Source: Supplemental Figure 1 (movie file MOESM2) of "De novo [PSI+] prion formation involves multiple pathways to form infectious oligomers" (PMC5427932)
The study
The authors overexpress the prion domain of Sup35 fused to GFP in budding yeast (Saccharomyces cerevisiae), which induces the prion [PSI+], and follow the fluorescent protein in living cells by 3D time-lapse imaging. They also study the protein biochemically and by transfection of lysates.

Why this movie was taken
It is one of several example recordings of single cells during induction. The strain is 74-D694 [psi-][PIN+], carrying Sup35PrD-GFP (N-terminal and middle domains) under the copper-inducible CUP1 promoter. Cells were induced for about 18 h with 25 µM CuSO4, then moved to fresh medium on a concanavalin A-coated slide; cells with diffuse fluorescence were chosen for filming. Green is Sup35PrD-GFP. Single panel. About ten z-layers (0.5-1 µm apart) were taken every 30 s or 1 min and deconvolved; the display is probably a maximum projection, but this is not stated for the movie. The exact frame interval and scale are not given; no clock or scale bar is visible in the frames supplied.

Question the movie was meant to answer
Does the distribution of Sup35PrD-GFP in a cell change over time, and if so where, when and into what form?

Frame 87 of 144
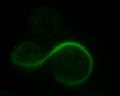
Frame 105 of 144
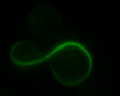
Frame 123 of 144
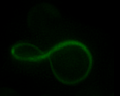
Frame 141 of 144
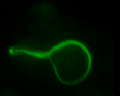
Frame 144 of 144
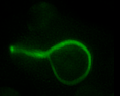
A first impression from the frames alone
The smaller loop appears to turn edge-on while the larger ring stays face-on. Seen: the smaller loop narrows to an almond and then nearly to a line, with a bright bar or spot at its tip. The larger ring stays open. Reopening at 136-137 is recorded in the notes. Inference: if the smaller loop rotates about the neck-tip axis, the shared strand twists at the neck, and the flat figure-of-eight turns into two loops in different planes. This could relax bending or twist stored during growth. Rotation of the whole smaller cell, or true flattening, could look the same.

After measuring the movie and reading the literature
Prion-fibre loop in smaller yeast cell narrows
In one pair of joined yeast cells, the part of a glowing prion fibre that loops through the smaller cell narrows almost to a line while the larger cell's ring stays open; tilting on edge is the likeliest reason, but depth was not measured.

The test that would settle this, the angle of the loop plane from z-stacks, cannot be run on collapsed frames, and my substitute was inconclusive: whether the two sides focus oppositely came out negative by fits and near zero without fits. Everything below rests on one cell pair (1 of 1). The three companion movies have no ring or strand through a neck (0 of 3).

What is seen. Overexpressed Sup35 prion domain forms a fibre that appears to run round a large cell, through the neck and round a smaller cell. The gap across the smaller loop falls from 21 px to 17 px at frames 115-118, 7-8 px at 131-134, reopens to 11 px at 135-137, and is unresolved after 141. The large ring keeps its width within about 2 px (frames). Narrowing begins near frame 105-110, earlier than the first reader said. Frames flicker in focus and gain, but none from 119 to 144 is saturated.

What it probably means. Between frames 112-116 and 137-140 the loop more than halves in width, yet the distance from neck junction to tip changes from 38.2 to 37.1 px. A fibre of fixed length squeezed flat should lengthen by a few pixels (inference). Bright-fibre signal in the small cell relative to the large did not drop (0.39, then 0.54-0.64), so fibre was probably not withdrawn. The tip brightens, as a strand running in depth could. Together these favour the loop leaving the image plane, about 60%.

What speaks against it. In the last four frames the length rises to 39.3 px, slightly towards flattening. Tilt alone does not explain the rising fibre ratio, and in a maximum projection summed signal is not protein amount. A glow below the loop ends near the old cell edge, but it is only 1.3-1.8 times the halo round the large ring, so it only modestly argues that the cell body persists. Rolling of the whole cell (20%) and true closing (15%) remain possible. Twist at the neck and release of strain are conjecture.

In print. Figure 2a row I shows this same cell with the loop open at 01:40 and narrowed at 02:18; the text does not comment. The nearest opened paper, PMC4287349, describes peripheral rings becoming smaller rings round the vacuole. The authors' follow-up could not be opened. What is left as new is a modest, single description; the authors' z-stacks and DIC frames could decide it.

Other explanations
1) Whole smaller cell rolls about the neck-tip axis with its loop, about 20%. For: same projection. Against: cells sit on concanavalin A; nothing marks the wall, so this is not excluded. 2) True in-plane closing or bundling of the two sides, about 15%. For: both sides look sharp in 137 and 139; length +1.1 px at the end. Against: no lengthening up to 140; reopening. It would survive if the fibre also shortened or slid through the neck. 3) Collapse or shrinkage of the smaller cell, about 5%. For: the bright outline narrows, halo excess is modest. Against: the glow below the loop has its steepest fall at y=71-77, near the early cell edge at y=73; upper side confounded by the neighbour cell. 4) Focus, scaling or projection artefact as the cause of the trend, under 5%: larger ring in the same frames stays open.

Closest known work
Nearest: PMC4287349 (opened, keyword passages): Sup35 dots grow into peripheral rings that later become smaller rings around the vacuole. Same: ring remodelling. Different: no loop narrowing across a neck in the passages read. PMC3098188 (opened, keyword passages): peripheral ring collapses round the vacuole; same difference. PMC5427932 (source, opened): pictures this cell, does not describe the change. PMC9321047 (opened, keyword passages): same group's later work on foci mobility and actin; no such loop in those passages. PMC4232767 (not opened, search abstract only): cytoophidium filaments partition to one daughter. PMC5639836 (authors' follow-up) could not be opened. Left as new: a description of one loop narrowing, reopening and narrowing again while the joined ring stays open.

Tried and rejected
Opposite-focus test: conflicting results, not used; a check also shared a moving split row between the strands. Its coplanar simulation gave +0.8 to +0.98, but real parts of the large ring gave only 0.05-0.6, so that benchmark is too optimistic. Projected outline 86 to 67 px no longer used as evidence: once the gap is zero it only measures twice the length; 103-106 is a tracing failure. Neck position by narrowest or dimmest column was unstable, replaced by extrapolating the large ring's strand. Box fluorescence ratio 0.52 to 0.68 includes diffuse signal; replaced by a fibre-only ratio. The glow below the loop was checked against the large ring's halo and downgraded.

